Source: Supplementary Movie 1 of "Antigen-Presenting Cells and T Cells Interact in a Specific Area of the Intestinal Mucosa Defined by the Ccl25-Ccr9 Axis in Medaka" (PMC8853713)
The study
The authors use transgenic reporter medaka (Oryzias latipes) larvae to study where T cells and antigen-presenting cells (APCs) are in the gut and how they behave, in larvae fed a control fishmeal diet or a soybean meal diet used to trigger intestinal inflammation (about 8 days of feeding).

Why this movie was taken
It is live confocal imaging of the posterior intestine of an anaesthetised double transgenic larva, Tg(il12p40b:mTq2; lck:GFP), in the inflammatory condition according to the caption. Green (GFP, lck promoter) marks T cells; mTurquoise2 (il12p40b promoter) marks activated APCs. The caption calls the APC colour cyan, but in this file the non-green cells appear grey-white. Single panel. The methods describe 1-hour recordings at one volume per minute, with 3D volumes cropped around individual APCs; the file has 101 frames and no printed clock or scale bar, so its exact timing and scale are unsure.

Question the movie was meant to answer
How do T cells and APCs behave, individually and relative to each other, in the living intestine?

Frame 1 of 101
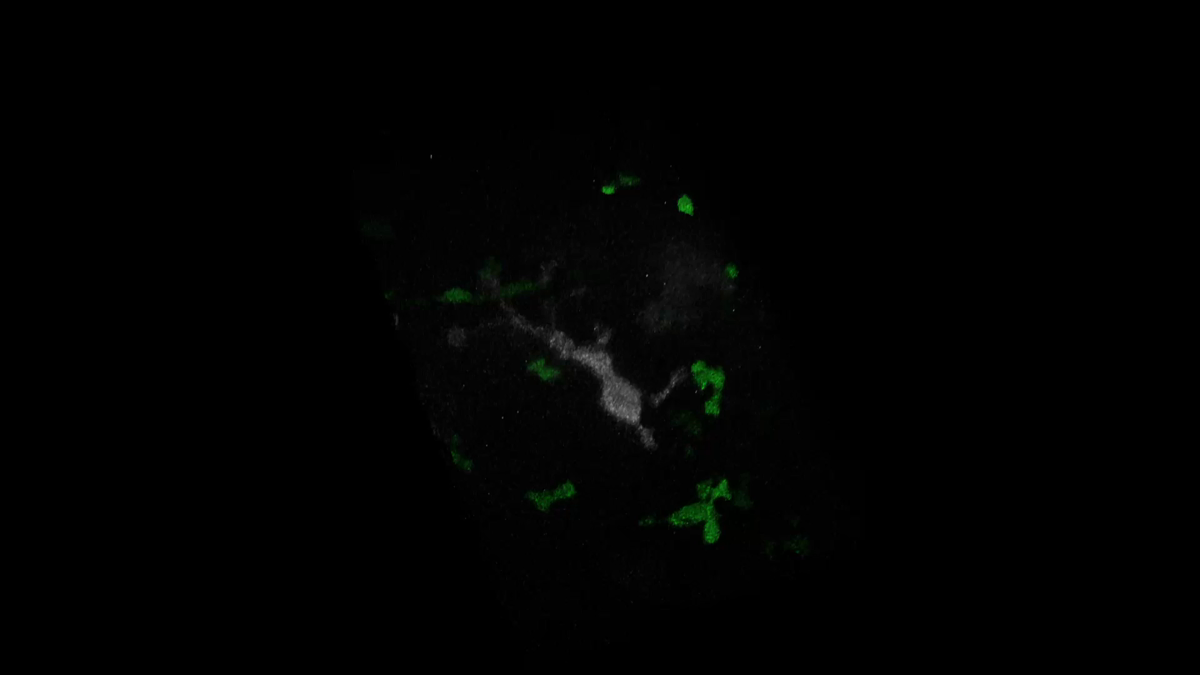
The intestinal mucosa here holds two immune partners. T cells carry GFP from the promoter of lck, the kinase that starts T-cell receptor signalling, although in zebrafish an lck:GFP line also marks NK-like and some myeloid-like cells (PMC5340972). The APC carries mTurquoise2 from the promoter of il12p40b, one of the p40 genes in fish; p40 is shared by IL-12 and IL-23, and carp have three p40 genes that do not all pair with p35 (PMC8481787). The reporter therefore suggests an activated cell that may make cytokines that steer T cells, but it does not show which cytokine. In other tissues, APCs sample antigen with their dendrites while T cells crawl by actin-driven shape change, pausing where they recognise peptide on MHC. The recording asks whether that division of labour holds in this inflamed gut.

At the start, one APC dominates, with a swollen body, probably housing the nucleus, and a long, branching arm that greatly extends its reach. A shorter process leaves the opposite end, and a detached-looking piece is probably another dendrite whose link is too thin or dim to see. Around a dozen T cells are scattered about it, some compact, others elongated, bent or lobed, as expected of crawling cells. The branched T-cell shape may be several cells touching. T cells lie near the far dendrites and beside the detached piece, but projected proximity does not prove contact, and one frame cannot show motion.

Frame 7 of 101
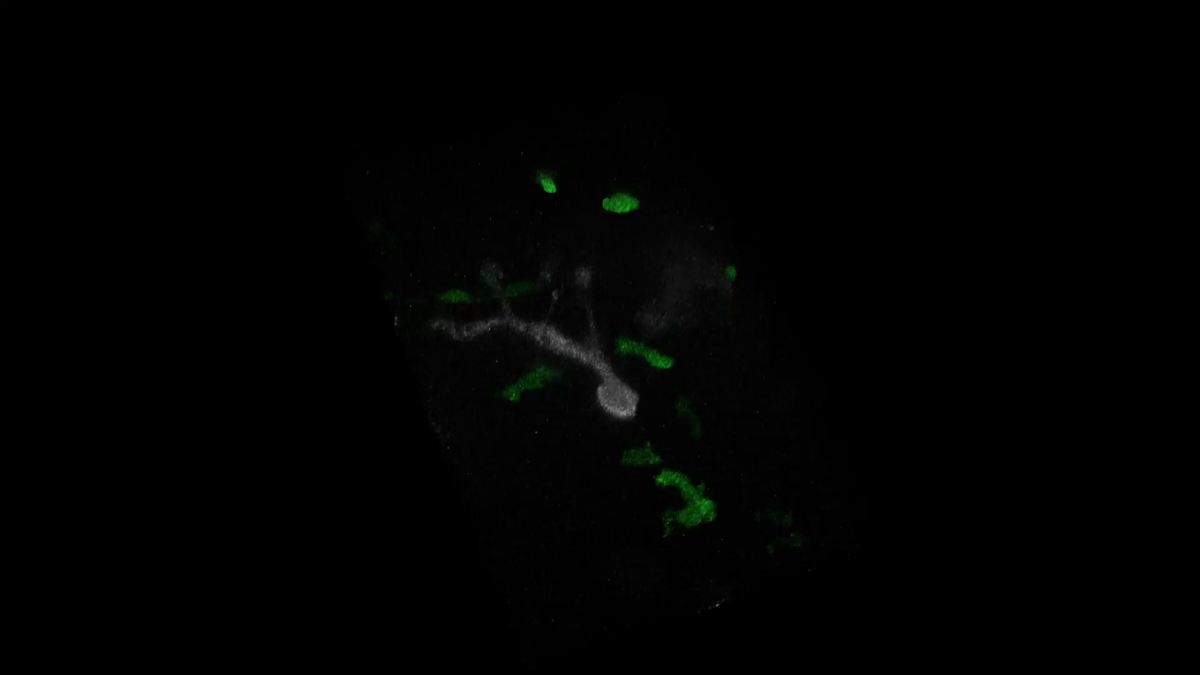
The APC stays anchored and redistributes its dendrites, while most nearby T cells crawl. Its body barely shifts, but the processes on the side away from the main arm are withdrawn within about three frames, leaving a smooth, rounded end. The apparently detached piece shortens toward the body as it goes, supporting its reading as a dendrite. Meanwhile the main arm reaches farther as a continuous process, and a stub near its base grows into a thin stalk with a bulbous tip. Such speed suggests actin-driven protrusion and retraction, probably probing for antigen, though no uptake is visible.

The T cell beside the withdrawn dendrite straightens and moves toward the arm's base. Another crosses from the edge of the imaged volume to the arm's underside, where it overlaps or merges in projection with a slower cell. A third travels beneath the APC body toward the T-cell cluster. Those by the far dendrites hardly move; they may be held by contact, or simply confined or resident.

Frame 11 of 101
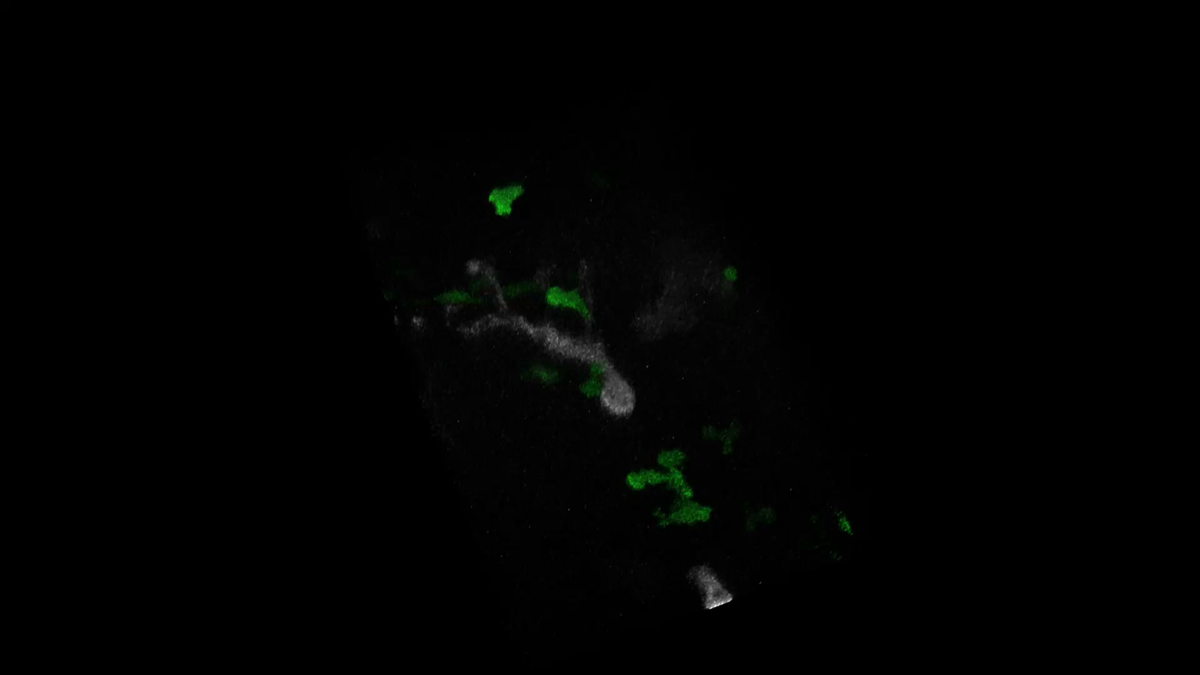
Two T cells now meet the anchored APC in different ways. One crosses the base of its thin stalk and keeps going toward the next branch, its narrow rear trailing at the stalk. This front-to-rear polarity fits actin-driven crawling, and the absence of a stop suggests scanning or simple passage rather than stable recognition. Beneath the arm, the merged T-cell shape separates, confirming at least two cells. One stays behind, while the other reaches the APC body by frame 9, then rounds up and lies against the body-arm junction through frame 11. That could be the start of antigen-dependent contact, but projection cannot prove touching and the stay is still brief.

The APC keeps remodelling: its distal arm thins and shortens, a small side process disappears, and the stalk's bulb shrinks while a far branch lengthens. T cells by the far dendrites remain nearly still. Meanwhile, a second il12p40b-reporter cell extends into the volume past the T-cell cluster; its flat base is where the crop cuts it, so whether it is migrating or only protruding is unclear.

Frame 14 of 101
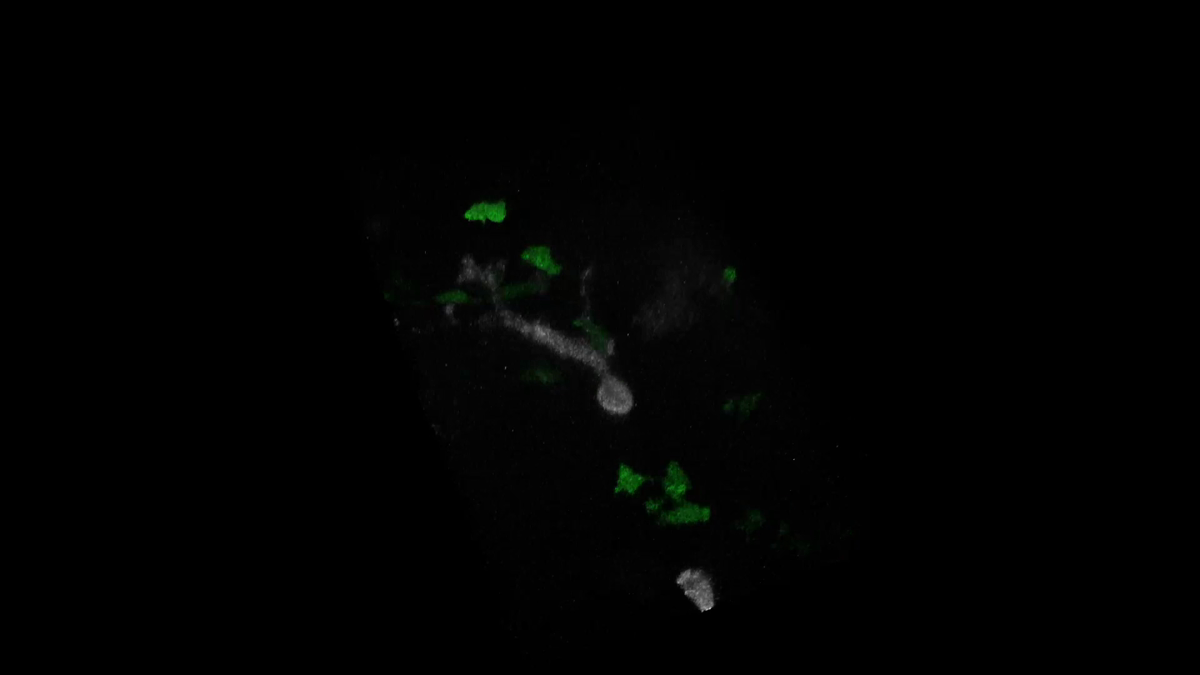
The T cell at the APC's body-arm junction does not settle into a lasting contact. By frame 13 it has largely left that side as a dim cell appears across the arm's base, clear by frame 14. This is probably the same cell slipping over or under the arm, which would fit brief scanning or passage better than a stable synapse. The other T cell changes course: in frame 12 it extends both toward the next branch and away from the arm, then withdraws the first extension and follows the second. Such a turn suggests competing actin-rich fronts, one of which wins.

The APC withdraws its lower distal branch while the upper branch's tip spreads into lobes, so it redirects its reach without moving its body much. The second il12p40b-reporter cell now lies almost wholly inside the volume, favouring migration over protrusion alone. The T-cell cluster loosens, supporting several touching cells, while T cells by the far dendrites stay put.

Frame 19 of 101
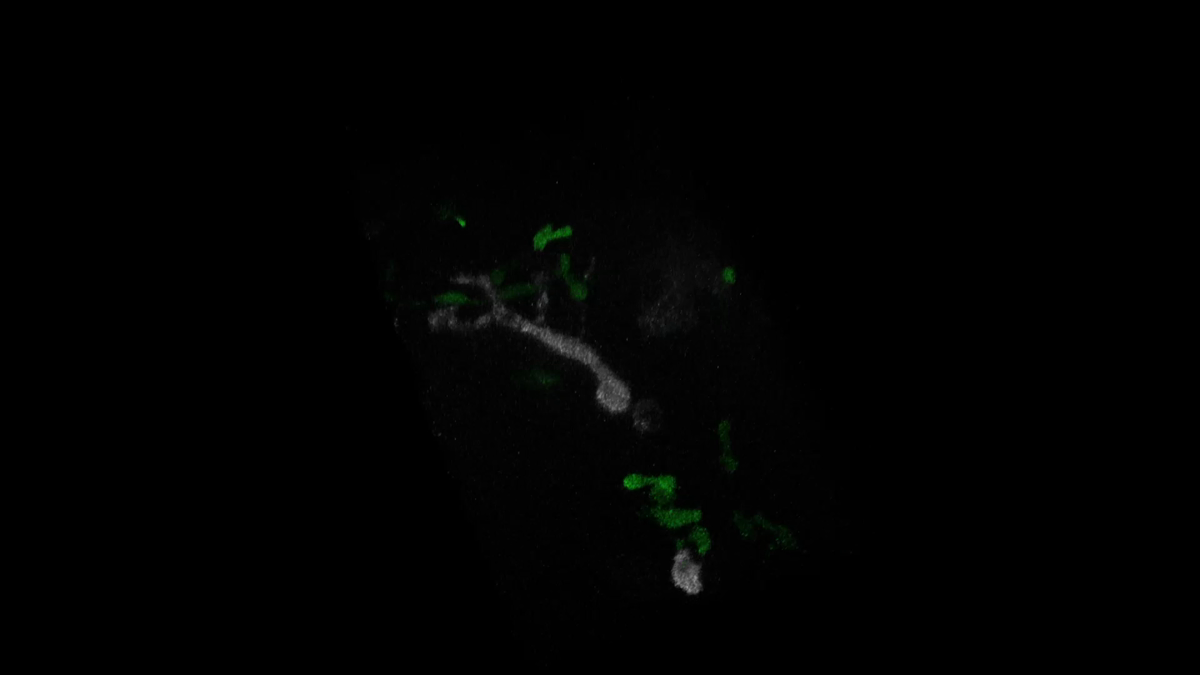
The APC explores on several fronts at once, while a T cell and the second il12p40b-reporter cell converge. From frame 17 the APC's mid-arm grows a new side dendrite, and its body forms a point that becomes a faint, ring-like bulb by frame 19. This is probably a thin membrane cup or swollen process tip, though a separate dim cell is possible. The lower distal branch becomes continuous again, so it had probably thinned rather than fully withdrawn by frame 14. It and the upper branch now flank a near-stationary T cell.

The T cell at the arm's base travels along the thin stalk, then leaves it and extends a new front toward its neighbour, supporting brief scanning over lasting arrest. In the cluster, one T cell moves out toward the second reporter cell, whose narrow end reaches it by frame 19. This could begin a contact, with attraction or chance equally possible. A T cell at the edge of the imaged volume fades to fragments, most likely crawling out of it.

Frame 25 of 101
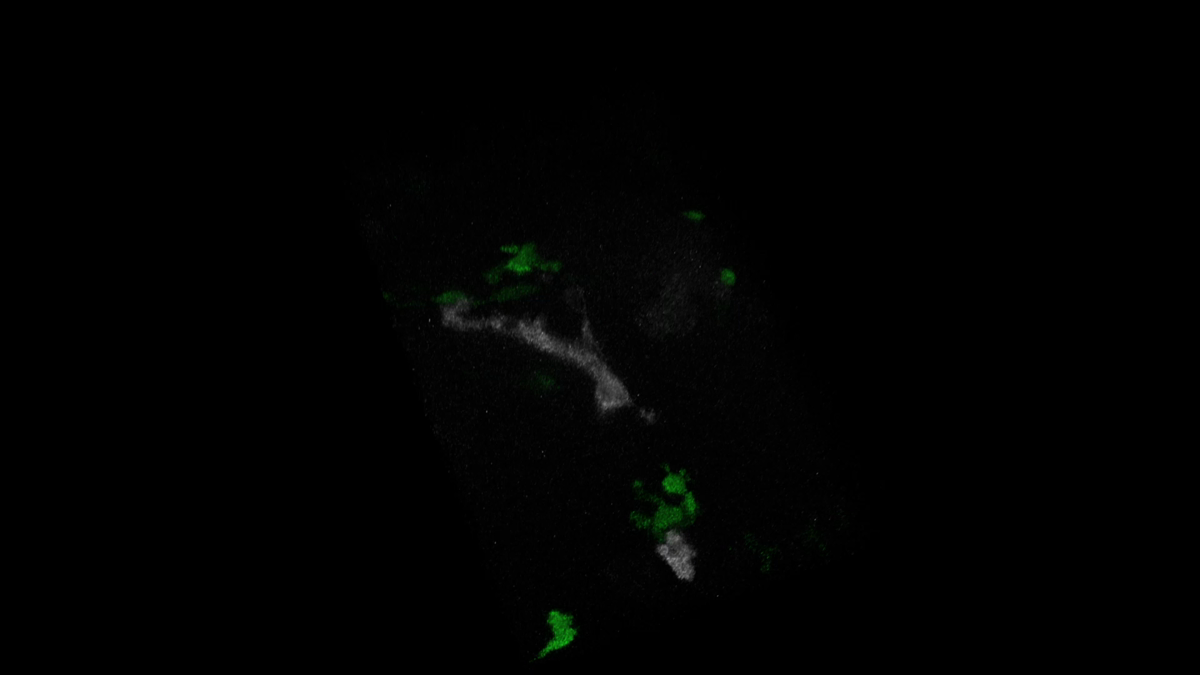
The second il12p40b-reporter cell migrates toward the T-cell cluster, but its T-cell encounters differ. The T cell that its narrow end had reached slides along its flank, then disappears by frame 24, probably out of the volume, so that meeting was brief. The APC's front forks around frames 20-22, then closes up against another T cell, which still lies across it at frame 25. This could be early contact, or crowding in projection. Beside them, the upper clustered T cell rounds up and puts out small protrusions, while a dim neighbour extends into the group.

The anchored APC's ring-like bulb becomes a thin, tethered process by frames 21-22, supporting a process tip over a separate cell; it reaches toward the cluster, then shortens. The upper distal branch withdraws while the lower tip turns up against the near-stationary T cell, and the stalk shrinks, then regrows. Meanwhile, a new T cell enters from the far edge and crawls inward, trailing a narrow tail.

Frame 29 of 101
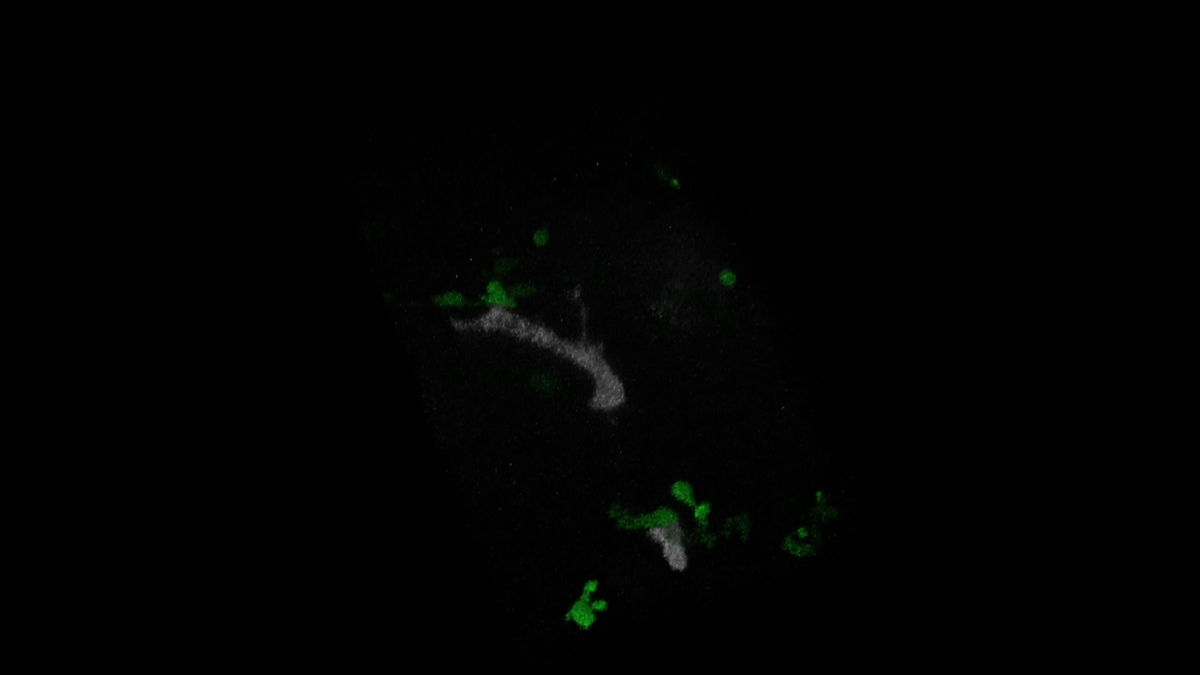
Both il12p40b-reporter cells now meet T cells, with differing persistence. The migrating reporter cell slows and forks against the broad clustered T cell, which stays against its front as it withdraws one extension and lengthens another. This prolonged apposition strengthens the case for contact, though crowding remains possible. Meanwhile a dim T cell appears to slide across the reporter cell's front and emerge on the other side, which looks more like scanning or passage. The upper clustered T cell stays joined to its neighbour by a thin strand: one stretched cell or two touching ones.

Near the anchored APC's distal arm, the branched T-cell shape separates by frame 27, most likely two touching cells. One leaves and rounds up; the other reaches the arm where a short dendrite had grown toward it. The APC withdraws its turned-up tip and mid-arm dendrite, while the stalk regrows. The newcomer from the far edge loses its tail, then extends two bulb-ended protrusions, probably exploring competing directions.

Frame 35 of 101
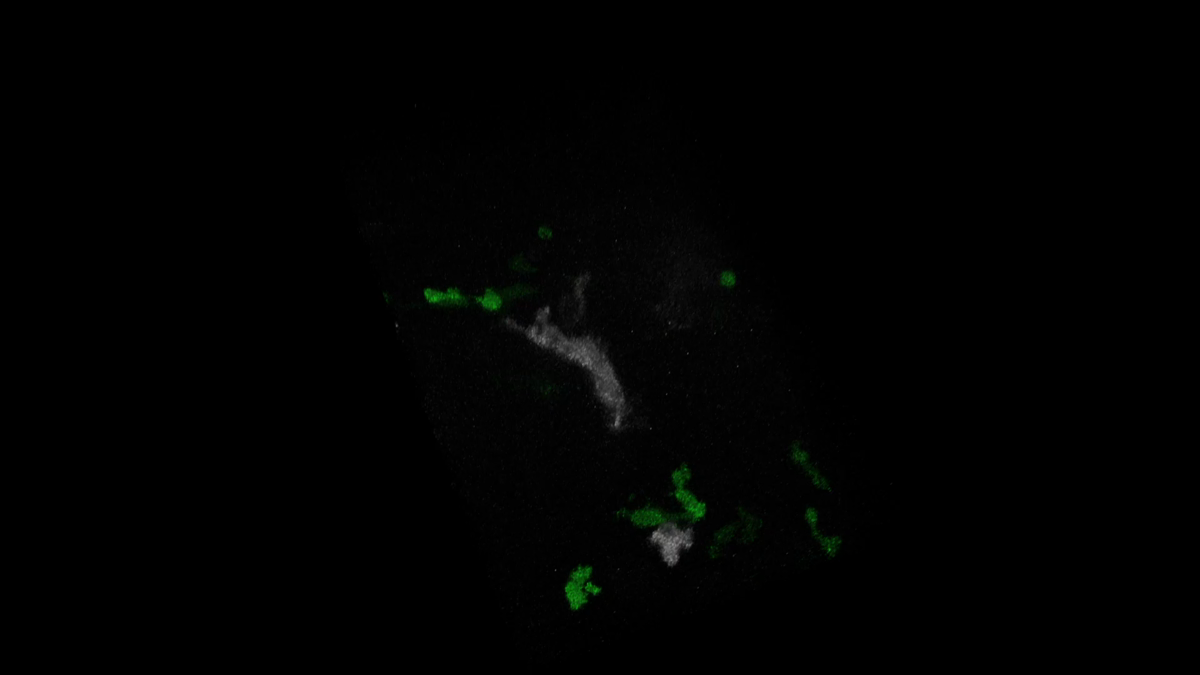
The migrating il12p40b-reporter cell stalls against the clustered T cells and spreads its front. Its rear barely moves while the front broadens into lobes on both sides, beneath the broad T cell that stays there throughout. This further supports lasting contact, although obstruction by the cluster could also halt it. The dim T cell instead leaves its flank and joins a dim neighbour by frame 33, consistent with brief scanning. The upper T cell's strand thickens until both ends form one body by frame 31, favouring a single stretched cell, which then pushes out a new front by frame 35.

The anchored APC withdraws much of its distal arm. The T cell there stays across the retreating tip until about frame 33, some six frames after it arrived, so the APC's own retraction probably helped end a brief meeting. The T cell then rounds up while a bulb-ended lobe, probably its own, spreads from beside it over a stationary T cell. The APC meanwhile grows a short bulbous process from the arm and a thin one from its body toward the cluster. The newcomer rounds up at frame 31, then elongates again and moves slightly inward, as if resetting its polarity.

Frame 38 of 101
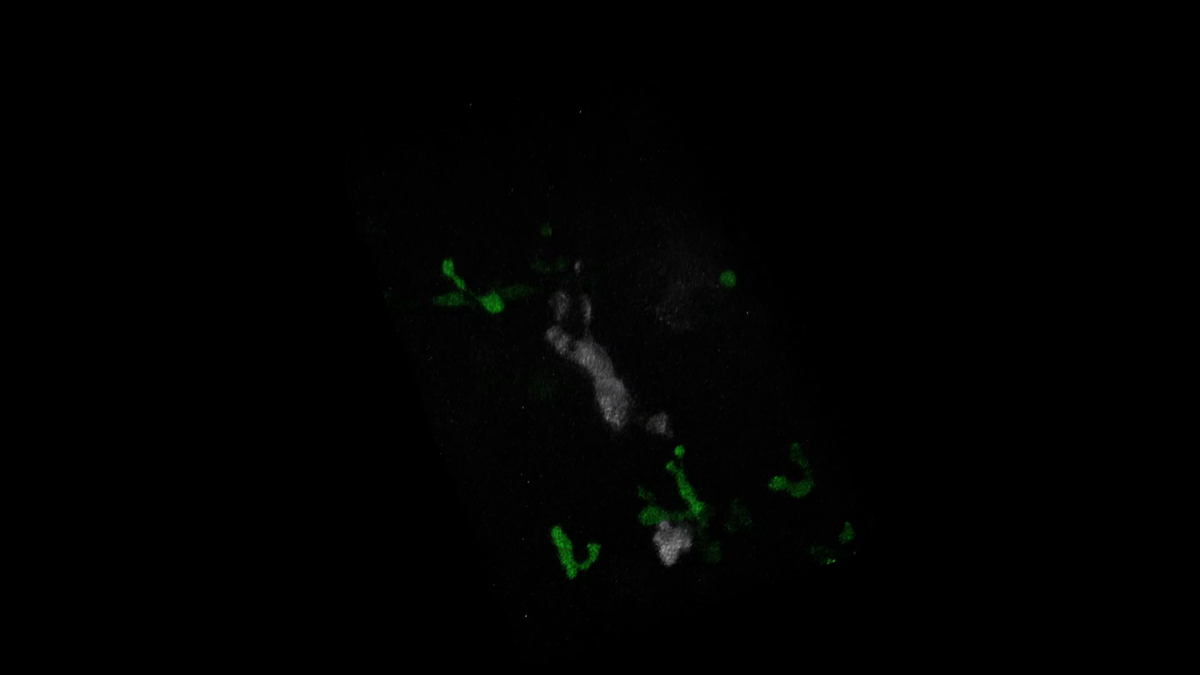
The anchored APC and the upper clustered T cell extend toward each other but do not visibly meet. At frame 36 the APC spreads a broad, dim sheet beside its thin process. This gathers into a bulb farther out and looks detached by frame 38, probably a veil-like dendrite whose tether has become too thin to see. Facing it, the T cell lengthens and splits its front into two bulb-tipped protrusions while its rear stays in the cluster. The narrowing gap could reflect guidance or coincident probing. The APC also withdraws its arm's fine tip and thins its stalk into disconnected-looking pieces.

The migrating reporter cell remains stalled with the broad T cell at its front, further supporting a lasting meeting, whereas the two dim T cells nearby separate. The T cell that met the APC's arm keeps a rounded body and swings its bulb-ended lobe away, with a thin thread joining the two by frame 38; this uncovers the dimmer, stationary cell beneath. The newcomer, now isolated beyond the cluster, crawls farther in and opens into a V, probably testing two fronts, while another T cell bends inward from a different edge.

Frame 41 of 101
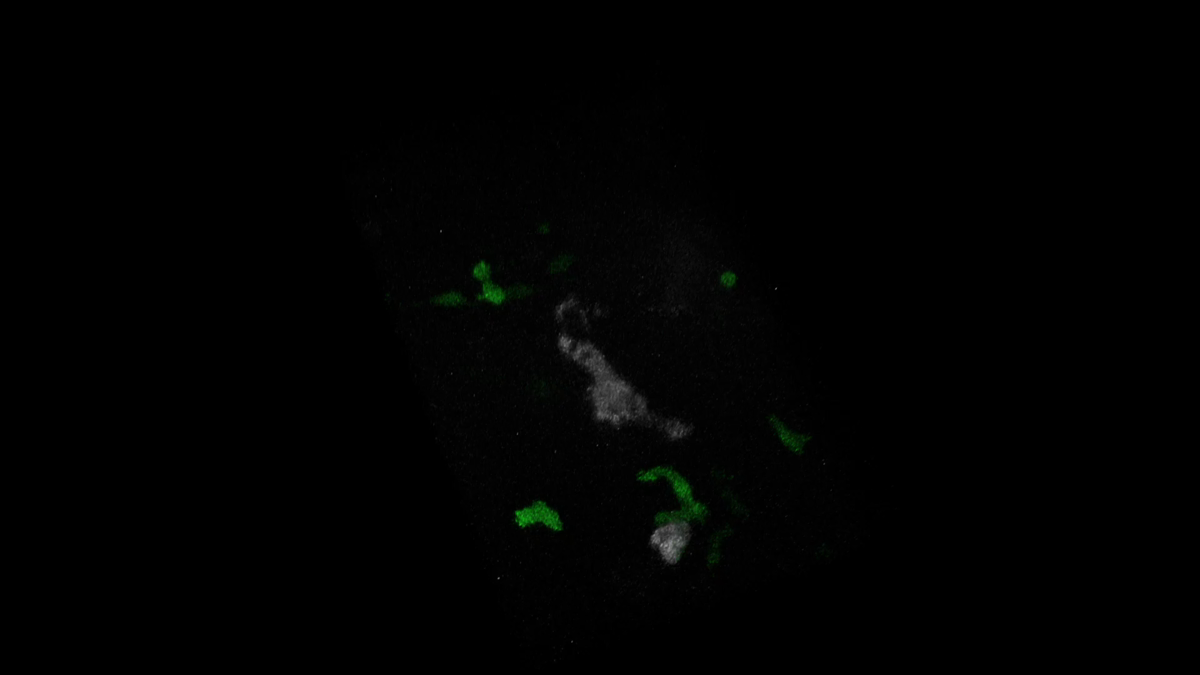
Two T cells resolve their split fronts, but only one turns away from the anchored APC. The clustered T cell lengthens one protrusion into a hook while the other dwindles to a dot and vanishes by frame 41. The isolated T cell loses one arm of its V by frame 39, crawls off along the other and bends, and its path brings it somewhat nearer the APC, though still more than two cell diameters away. One actin-rich front has probably won in each. The clustered cell's turn weakens the guidance reading, although the APC bulb facing it, now visibly tethered and so confirmed as a dendrite, still reaches slightly farther.

The APC body broadens, while processes at its opposite end curl into a ring by frames 39-40 that partly opens again. They may be wrapping an unlabelled cell or space, though overlapping dendrites would look similar. The migrating reporter cell draws in its lobes and rounds up, yet the broad T cell remains at its front, so their apposition outlasts this reshaping. Near the retreating arm, the rounded T cell's bulb-ended lobe draws back beside its body, as expected of one cell probing.

